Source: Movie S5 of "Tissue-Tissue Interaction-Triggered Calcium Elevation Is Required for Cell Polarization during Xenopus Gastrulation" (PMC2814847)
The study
The authors culture pieces of Xenopus laevis embryo tissue side by side on fibronectin-coated glass, image calcium in the cells, and ask how contact between tissues relates to calcium and cell polarity. Chordamesoderm is made by overexpressing nodal mRNA in animal caps (explants from the top of the embryo); untreated animal caps serve as ectoderm.

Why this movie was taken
It tests contact with separate cells instead of a whole piece of tissue. Ectoderm cells were dissociated in calcium- and magnesium-free medium, returned to normal medium, and placed beside a chordamesoderm explant. Single panel, with the chordamesoderm tissue on the lower side. Green is the calcium dye Fluo 4-AM in the cytoplasm (brighter when calcium rises); red is membrane RFP. The dye was loaded into the nodal-expressing explant. No clock or scale bar is printed; frame interval and scale are not clearly stated for this movie.

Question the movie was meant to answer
What, if anything, happens to calcium in the chordamesoderm tissue when single ectoderm cells attach to it?

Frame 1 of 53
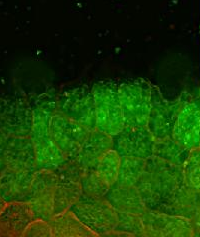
The explant is a sheet of chordamesoderm, the tissue that forms the notochord, made here by nodal signalling in animal cap cells. In the embryo such cells polarize, crawl between one another and lengthen the body axis while bordering other tissues. Resting cells keep cytoplasmic calcium low by pumping it into the endoplasmic reticulum and out across the plasma membrane; a receptor, adhesive or mechanical stimulus can open channels and raise it briefly, and in other Xenopus dorsal explants such rises spread between cells as waves. The experiment asks whether single ectoderm cells, without an organized tissue behind them, are enough to trigger such a response.

At the start, the chordamesoderm cells are packed together, their borders marked by membrane RFP, and their free edge faces open substrate with thin, ruffled margins. Two large, rounded, very faint bodies lie against that edge, probably the ectoderm cells, dim because the dye was loaded into the explant; one sits in a concavity of the margin, so contact may already have begun. Fluo-4 is uneven: several edge cells and a few deeper ones outshine their neighbours. One frame cannot separate higher calcium from greater dye loading or cell thickness, so this pattern serves as the baseline, and no wave can be inferred yet.

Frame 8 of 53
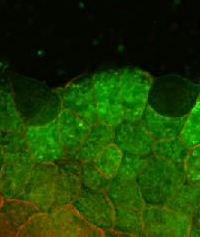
The two ectoderm cells are now seated against the chordamesoderm, and their contact with it appears to widen. The margin cups the rounder cell, with its flanking neighbours rising on either side. The other has gone from a rounded outline to a wedge fitted between explant cells, while the bright chordamesoderm cell beneath it looks shorter and broader. Probably cadherins, which work again once calcium is back in the medium, are joining the membranes, while cortical tension keeps the less spread cell round. The focal plane also seems to have risen off the glass, which would make rounded cells look sharper and more deeply embedded, so only part of this change is certainly adhesion.

Fluo-4 shows no clear flash or spreading wave: the initially bright chordamesoderm cells stay bright, and those touching ectoderm do not stand out anew. Contact therefore precedes any obvious calcium response. The ectoderm cells remain dark, supporting their identification as the unloaded partners.

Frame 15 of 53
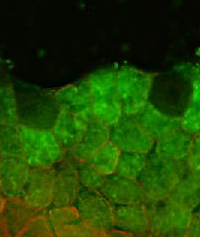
The chordamesoderm and ectoderm cells are tightening their junctions, and the ectoderm cells are being built into the margin. The rounder ectoderm cell has exchanged its smooth outline for straight-sided facets against its neighbours, as expected when adhesion spreads a contact and outweighs the cortical tension that kept the cell round. A thin Fluo-4-loaded process, probably from the flanking chordamesoderm cell, has grown over its outer shoulder, so the explant seems to be partly enclosing it. The other ectoderm cell stays wedged in, its free surface now nearly level with the margin. Narrow clefts have opened between some deeper chordamesoderm cells, perhaps as they shift position or simply because the focal plane differs.

Fluo-4 dips by about 15%, then climbs back roughly a fifth above its low point. Deep cells that touch no ectoderm rise with the edge cells, and the cell-free medium brightens in nearly the same proportion, so a change in illumination or display explains most of this better than calcium does. No single-cell flash or travelling wave is visible, so firm attachment has still not produced a clear calcium response.

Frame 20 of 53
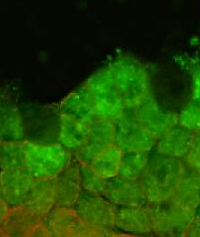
The chordamesoderm margin beside the wedged ectoderm cell pulls back abruptly, between two consecutive frames, after a period of slow drift. That ectoderm cell moves inward with its loaded neighbours, and the bright cell beneath shortens and broadens, while cells near the middle of the explant hardly shift. The recoil is therefore local; probably the edge lost some grip on fibronectin and tension in the sheet drew it in, though active contraction is possible. The ectoderm cell stays attached throughout, so its junctions apparently bear load.

At the other ectoderm cell, the overlying process breaks into bright beads, perhaps by retracting or blebbing. The cell's facets also soften as focus blurs, so the enclosure I suggested earlier is less secure.

Fluo-4 brightens slightly in the compressed bright cell, which greater thickness could explain. Its neighbours do not follow, so neither attachment nor this mechanical jolt has launched a visible calcium wave.

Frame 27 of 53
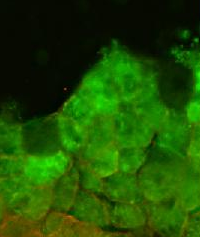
The chordamesoderm is reshaping along its margin, not simply retracting. The wedged ectoderm cell and its loaded neighbours sink inward in small steps, while the loaded cells between the two ectoderm cells push outward and form a steeper peak. The deep cells between them hardly move, so the cells are shearing past one another rather than drifting together. This weakens my earlier reading of a single passive recoil: probably traction at the peak and tension along the sinking flank pull in opposite directions. The wedged ectoderm cell's free surface tilts and stays joined to the higher flank, which again implies a load-bearing junction. A cleft opens deeper in the explant, beyond the peak, perhaps where contacts yield to this strain.

Fluo-4 strengthens a little in the compressed bright cell and across the peak, but gradually and with blurred borders, so thickness or focus could explain it. No cell flashes and no wave spreads.

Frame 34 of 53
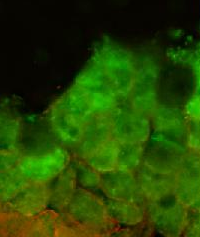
The peak of chordamesoderm is leaning over the wedged ectoderm cell and away from the other one. Its cells shift further than those deeper in the explant, though part of the sideways movement is shared by the whole explant. The ectoderm cell's exposed width narrows, and its once crisp free surface becomes indistinct. A small Fluo-4-loaded patch now sits on that surface, probably a protrusion from a neighbour, so the explant may be starting to cover this cell, though focal drift could add to the blur.

On the opposite flank, the cleft straightens between the peak and the cells beneath the other ectoderm cell, and a thin loaded strand running from it along a cell border, faint at first, sharpens. I suspect a protrusion reaching between cells; by the end of the interval the strand shows no excess of membrane RFP, which makes an edge-on membrane fold less likely. A dark, rounded gap, or possibly a vacuole, also becomes clear deeper in that flank.

Fluo-4 falls about a tenth across the explant, and the peak keeps its brightness relative to the other cells, so the peak does not fade on its own. The cell beneath the wedged ectoderm stays the brightest of its group while remaining compacted. Ongoing rearrangement and contact still bring no visible calcium flash or wave.

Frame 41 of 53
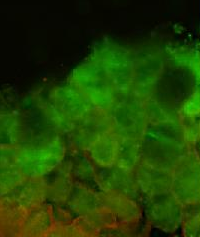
The sinking flank reverses: the wedged ectoderm cell and the loaded cell beneath it move steadily back outward, while the tip of the peak stays put. They travel together, the ectoderm cell somewhat further, so their junction still holds, and the ectoderm cell lengthens outward as its neighbour rounds up. Relaxed tension or renewed traction at the edge could explain this; my earlier picture of steady sinking was too simple. The flanking chordamesoderm cell is drawn into a thin rim along the ectoderm cell, leaving a dark gap behind it. The surface patch rides outward with the ectoderm cell and dims with its surroundings, so covering is not confirmed.

The other ectoderm cell looks rounder. Late in the interval a strongly loaded cell fills in along its outer shoulder as a slanting band where only beads and a thin layer lay before. The band comes in from the border of the field and is no brighter than the loaded cell on the same ectoderm cell's inner side, so an arriving or spreading cell explains it better than a calcium rise. The cleft on that flank narrows to a border, perhaps through renewed adhesion, though the dark cavity vanishing deeper in suggests a focus change. The strand persists.

Fluo-4 and membrane RFP both fall across the explant while detail blurs, which fits defocus, dimmer illumination or bleaching better than lower calcium. No flash or wave follows this movement.

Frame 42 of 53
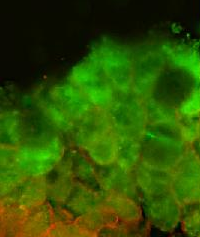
The chordamesoderm keeps its arrangement over this single frame step. Both ectoderm cells stay seated among the same neighbours, and the thin rim beside the wedged one holds, so the outward shift seen earlier has not broken their junctions. No tracked group of cells moves enough to suggest a burst of traction or contraction.

Fluo-4 brightens by about a quarter in every part of the explant at once, in the deepest cells as much as beside the ectoderm. Membrane RFP, which does not report calcium, brightens by about half in the same step, and the cell-free medium brightens too. A jump in illumination, detector gain or display scaling therefore explains the change; a calcium rise confined to chordamesoderm cells would not lift the RFP or the empty medium. Relative to its neighbours, no cell stands out anew, including those touching ectoderm, so there is still no contact-triggered flash or wave. Absolute brightness cannot be compared across this step.

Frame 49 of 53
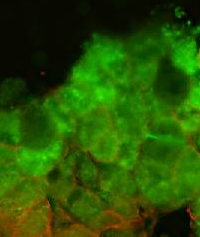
The chordamesoderm margin beside the wedged ectoderm cell recoils a second time, midway through the interval and between two consecutive frames. The ectoderm cell and its loaded neighbours jump inward together, the thin rim that had arched off the flank snaps flat, and the blurred edge becomes crisp, while the rounder ectoderm cell and its flank do not follow. The jump is about half the size of the first recoil. Probably the edge again lost its hold and tension drew it in; the ectoderm cell stays attached. The faint rounded body already lying outside this cell becomes distinct at the same step, so it need not be a new arrival.

The rounder ectoderm cell draws out, early and then more slowly, into a teardrop whose tip points to the free edge between the peak and the loaded cell on its outer shoulder. That loaded cell gathers from a slanting band into a compact lobe that presses in on it. Probably the lobe's cortex contracts while adhesion holds the ectoderm tip, so I now read this as deformation between neighbours rather than progressive enclosure. On the same flank, deep chordamesoderm cells draw outward and a gap widens behind their smooth rear margin, consistent with tension overcoming contacts there.

The lobe's strong Fluo-4 signal was there before it compacted and stays level relative to the explant, and neither the recoil nor the squeezing makes neighbours brighten in sequence, so there is still no calcium flash or wave.

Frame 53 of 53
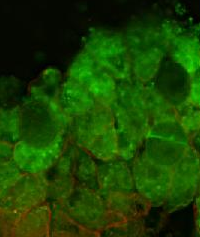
A chordamesoderm cell flanking the wedged ectoderm cell is blebbing at its free edge. A small, membrane RFP-rimmed bulge appears, is gone one frame later, then returns larger and narrows as Fluo-4 and RFP concentrate at its cap. Such cycles usually mean that pressure lifts membrane off the actin cortex before a cortex rebuilt inside the bleb pulls it back [PMC4632591]. Here contractile tension or weakened cortical attachment is probably responsible. Cap brightness could reflect membrane folding rather than calcium.

Both ectoderm cells stay attached but look rounder. The teardrop's tip has shortened, so the squeezing I described was transient or partly a focal-plane effect. The bright cell beneath the wedged one curves into a cup, keeping a broad contact.

Fluo-4 falls by about a fifth throughout the explant and membrane RFP by about a third, while borders sharpen. Because the calcium-insensitive label falls at least as much, bleaching, dimmer illumination or a thinner optical section explains the loss better than a fall in calcium. The last frames again bring no flash or spreading wave around either contact, though a transient shorter than the frame interval could be missed.

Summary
The explant's chordamesoderm cells act as an adhesive, contractile sheet, gripping each other and fibronectin. By frame 8 two unloaded bodies, probably the ectoderm cells, were seated in its margin, and by frame 15 one had straight facets against its neighbours, fitting adhesion (probably cadherin-based) overcoming cortical tension. The margin beside the other recoiled abruptly between frames 17 and 18. From 20 to 27 that flank sank while the cells between the two ectoderm cells rose into a peak, so neighbours sheared past each other; the peak then leaned over the wedged ectoderm cell by 34. By 41 the flank had moved back outward, and a second, smaller recoil followed between 45 and 46. Both contacts held throughout, so the junctions probably bore load. Around 42–49 the rounder ectoderm cell was drawn into a teardrop beside a compacting loaded cell, then relaxed, and a flanking chordamesoderm cell blebbed at 50 and 52–53. Fluo-4 drifted across the whole explant: a dip near 11, a rise to about 27, a fall to 39, a jump at 42 and a decline by 53. The jump at 42 also appears in membrane RFP and in empty medium, and the final decline is shared by RFP, so overall brightness does not report calcium here.

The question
Attachment of single ectoderm cells produced no calcium flash or spreading wave in the chordamesoderm in any of the 53 frames. Apart from the moving margin and the bleb, no tracked spot rose as much as 1.5-fold relative to the explant within seven frames. In the study's other movies, chordamesoderm does show clear events: groups of cells flash for single frames beside a whole ectoderm explant (Movie S1, with G-CaMP), and cells pushed by a glass needle brighten about 1.7- to 2.6-fold (Movies S6 and S7). Single-cell contact, and even the two recoils of the margin, therefore did not visibly reproduce what whole tissue or pushing can do. One slow change remains: the cell cupping the wedged ectoderm cell goes from about 1.4 to 1.75 times the explant's typical brightness between frames 8 and 34, as it is compacted. Thickness probably explains this, but a slow, small calcium rise is not excluded. Only two ectoderm cells are followed, contact may precede frame 1, the frame interval is not known, indicators and timing differ between movies, and nothing shows that the dye in this explant could still respond.

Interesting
1. The chordamesoderm cell beneath the wedged ectoderm cell changes from a column (frame 1) to a block (15) to a cup (53). Adhesion and cortical tension may let the ectoderm cell indent its neighbour. The shape change is fairly certain, the mechanism less so. Ablating the junction, or blocking C-cadherin or myosin II, while taking z-stacks would test it.

2. A Fluo-4 strand appears along a border between dim deep cells by about frame 27, sharpens by 34 and persists to 53. It could be a loaded protrusion squeezed between them or, less likely, a new division boundary; membrane RFP is not enriched there at 34, which makes a membrane fold less likely. I am sure it persists and unsure what it is. Mosaic membrane labelling, a nuclear marker and z-stacks would separate these.

3. The margin beside the wedged ectoderm cell recoils twice (17–18 and 45–46), and a neighbouring chordamesoderm cell blebs at the end. Contact may raise contractility, the edge may repeatedly lose its grip on fibronectin, or the cells may be stressed by dye or light. The recoils and blebbing are clear; a link to contact is a guess. Comparing recoil and bleb rates at contacting and free edges, with a cortical actin reporter and lower light, would test it.

